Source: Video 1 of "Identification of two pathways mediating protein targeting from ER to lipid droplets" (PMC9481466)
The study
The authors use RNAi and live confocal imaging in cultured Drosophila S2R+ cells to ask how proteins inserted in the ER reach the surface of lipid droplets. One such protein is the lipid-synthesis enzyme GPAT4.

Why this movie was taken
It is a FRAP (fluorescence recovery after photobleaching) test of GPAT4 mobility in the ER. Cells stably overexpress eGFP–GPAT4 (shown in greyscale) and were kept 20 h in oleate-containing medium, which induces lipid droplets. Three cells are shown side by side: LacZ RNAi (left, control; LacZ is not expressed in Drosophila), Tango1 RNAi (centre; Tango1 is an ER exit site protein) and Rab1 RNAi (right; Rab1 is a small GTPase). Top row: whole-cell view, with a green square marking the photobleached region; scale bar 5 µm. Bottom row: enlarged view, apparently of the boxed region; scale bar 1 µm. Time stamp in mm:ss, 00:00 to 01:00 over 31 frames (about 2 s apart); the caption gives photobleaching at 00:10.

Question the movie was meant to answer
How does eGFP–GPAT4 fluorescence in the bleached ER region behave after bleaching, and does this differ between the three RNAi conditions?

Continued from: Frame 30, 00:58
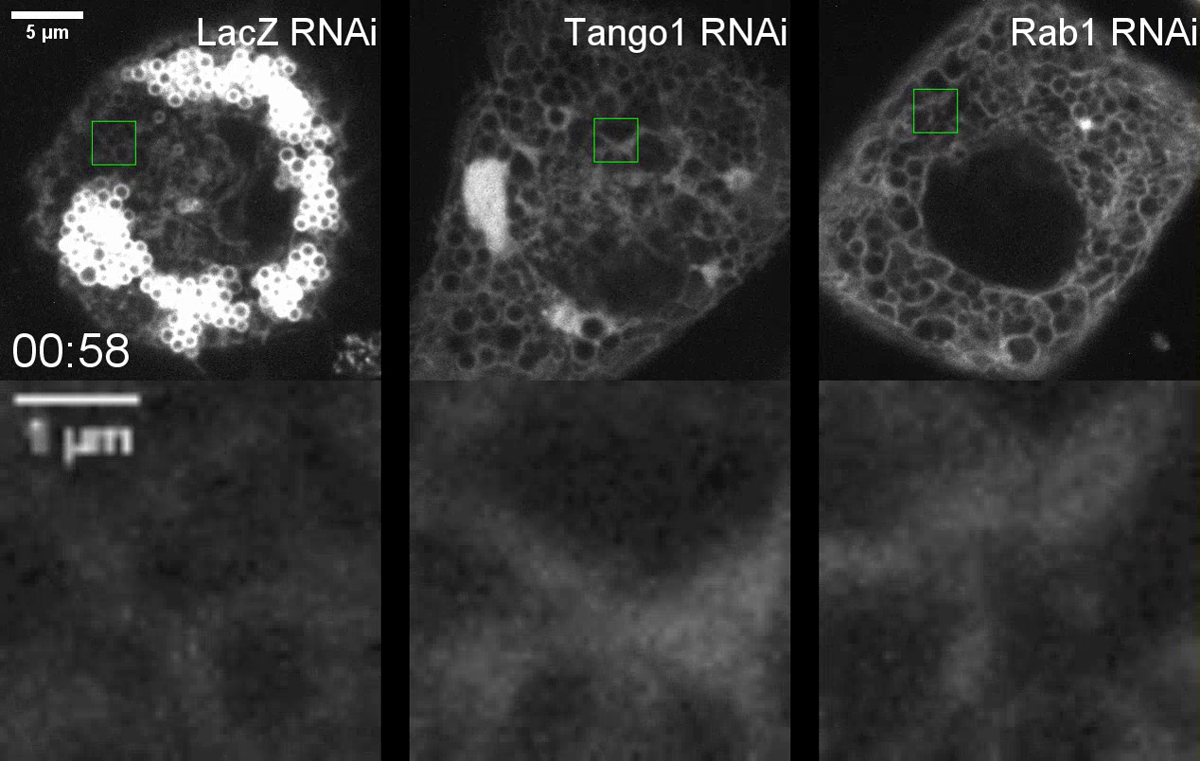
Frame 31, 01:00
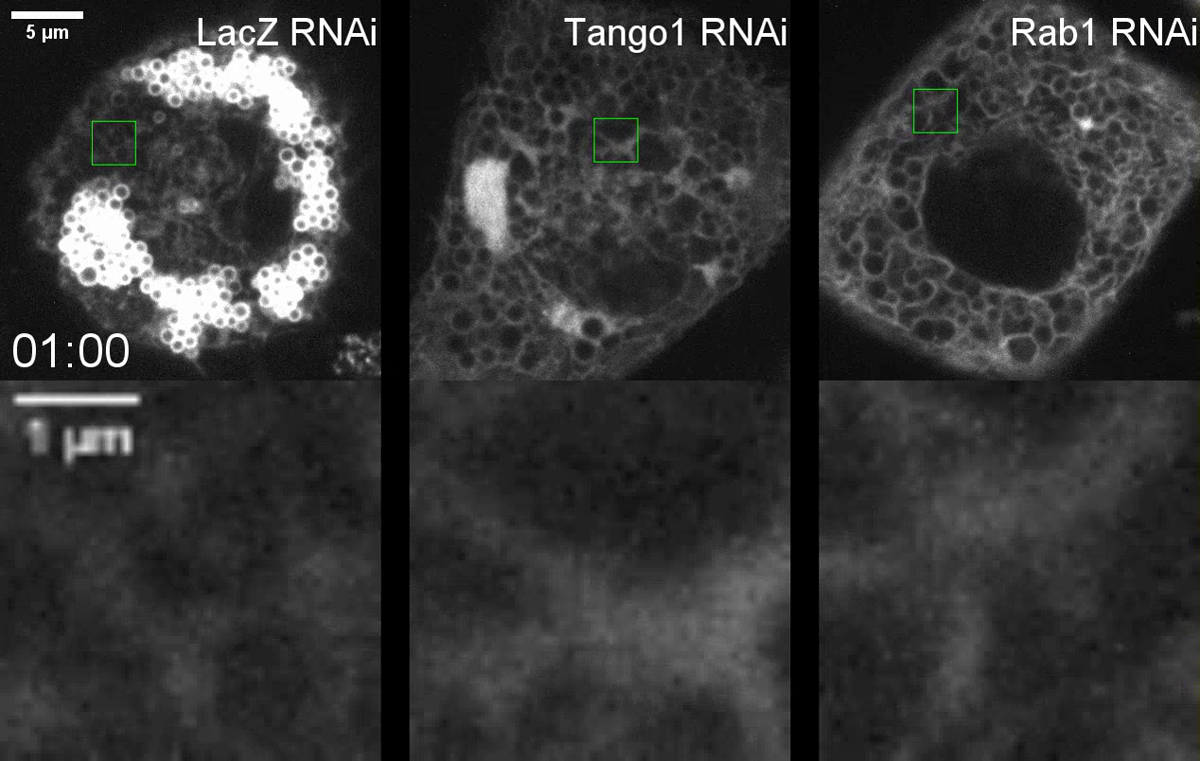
The ER in the Rab1-depleted cell shifts again as the movie ends. The curved path that had thickened by 00:58 becomes fainter and more diffuse, while a short strand below it strengthens and lengthens toward it. The patch as a whole hardly changes, so membrane carrying GPAT4 has mainly moved within it. ER movement thus explains the path's sudden changes, while the patch keeps the modest gain made since 00:50.

In the Tango1-depleted cell, the GPAT4-bearing band still cradles the droplet-sized dark area and only softens. The control's faint strands waver.

Fifty seconds after the bleach, about 35–38% of the lost fluorescence is back in the knockdown patches and 23% in the control, whose droplets alone carry bright coats. Allowing for dimming of distant ER raises these to roughly 60% and 35%. In the knockdowns, the patch is now about as depleted as the ER around it, so much of the shortfall reflects a drained neighbourhood rather than immobile protein. Neither Tango1 nor Rab1 therefore appears necessary for GPAT4 to move through ER membrane. Their loss more likely impairs transfer onto droplets, though one cell per condition cannot exclude a modest mobility difference.

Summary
GPAT4 makes triacylglycerol precursors in the ER membrane and, from other work, moves onto already formed droplets across membrane bridges (PMC12687460). At 00:00 the control's clustered droplets carry intense GPAT4 coats. The Tango1- and Rab1-depleted cells have made droplets too, but keep most GPAT4 in ER wrapped around uncoated droplets. The three ER patches start at similar displayed brightness. Bleaching at 00:10 removes over four-fifths of each patch's signal and about half of that 2 µm beyond it, probably mostly through stray light. From about 00:14, unbleached GPAT4 re-enters all three patches and outlines ER around dark, droplet-sized areas. Recovery slows after about 00:34 without a clear plateau, and ER movement dominates the visible changes, including a late thickening and fading of one path in the Rab1-depleted cell. The control's ER regains fainter strands, visible from about 00:36. Distribution between ER and droplets does not visibly change. Mobile GPAT4 beside uncoated droplets suggests a missing transfer route rather than trapping in the ER.

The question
Partly answered. By 01:00 about 23% of the lost signal has returned in the control, 35% after Tango1 loss and 38% after Rab1 loss. Correcting for dimming of distant ER gives roughly 35%, 58% and 61%. All three recover with a half-time of about 10–17 s, depending on the correction, as expected for a 3 µm box and GPAT4's published ER diffusion of about 0.035 µm²/s (PMC3913038). Neither knockdown slows or abolishes GPAT4 movement in any obvious way. Incomplete recovery does not prove an immobile fraction, because the surrounding ER is itself depleted and imaging bleaches further. The control's smaller return does not prove lower mobility: out-of-focus or droplet-bound GPAT4 may have added to its starting signal. One cell per condition cannot settle whether rates or mobile fractions differ.

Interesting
First, the control's bleached ER regains less than the knockdowns' despite intensely coated droplets micrometres away, and its small GPAT4-rich spot does not reform. Droplet-bound GPAT4 may return to the ER slowly, as model membranes suggest for hairpin proteins (PMC7414839). Confidence is low, since the coats are saturated in the display and could hide losses. Photoactivating GPAT4 on droplets, or bleaching the whole ER, would test this.

Second, the Tango1-depleted cell holds large, persistent GPAT4-rich bodies without obvious dark cores. They could be stacked ER, aggregates or tightly packed coated droplets. Their presence in this cell is clear, and the companion cell-fusion movie of Tango1 depletion also shows compact GPAT4-rich bodies; their identity and link to Tango1 are not clear. Neutral-lipid staining, correlative electron microscopy and bleaching inside a body would distinguish these.

Third, coated droplets in the control form tight clusters, whereas uncoated droplets in the knockdowns are spread through the ER. Coating might promote clustering, or both might follow from altered ER–droplet contacts. The contrast is clear here but rests on one cell each. Measuring droplet spacing across many cells, with and without GPAT4 overexpression, would test it.

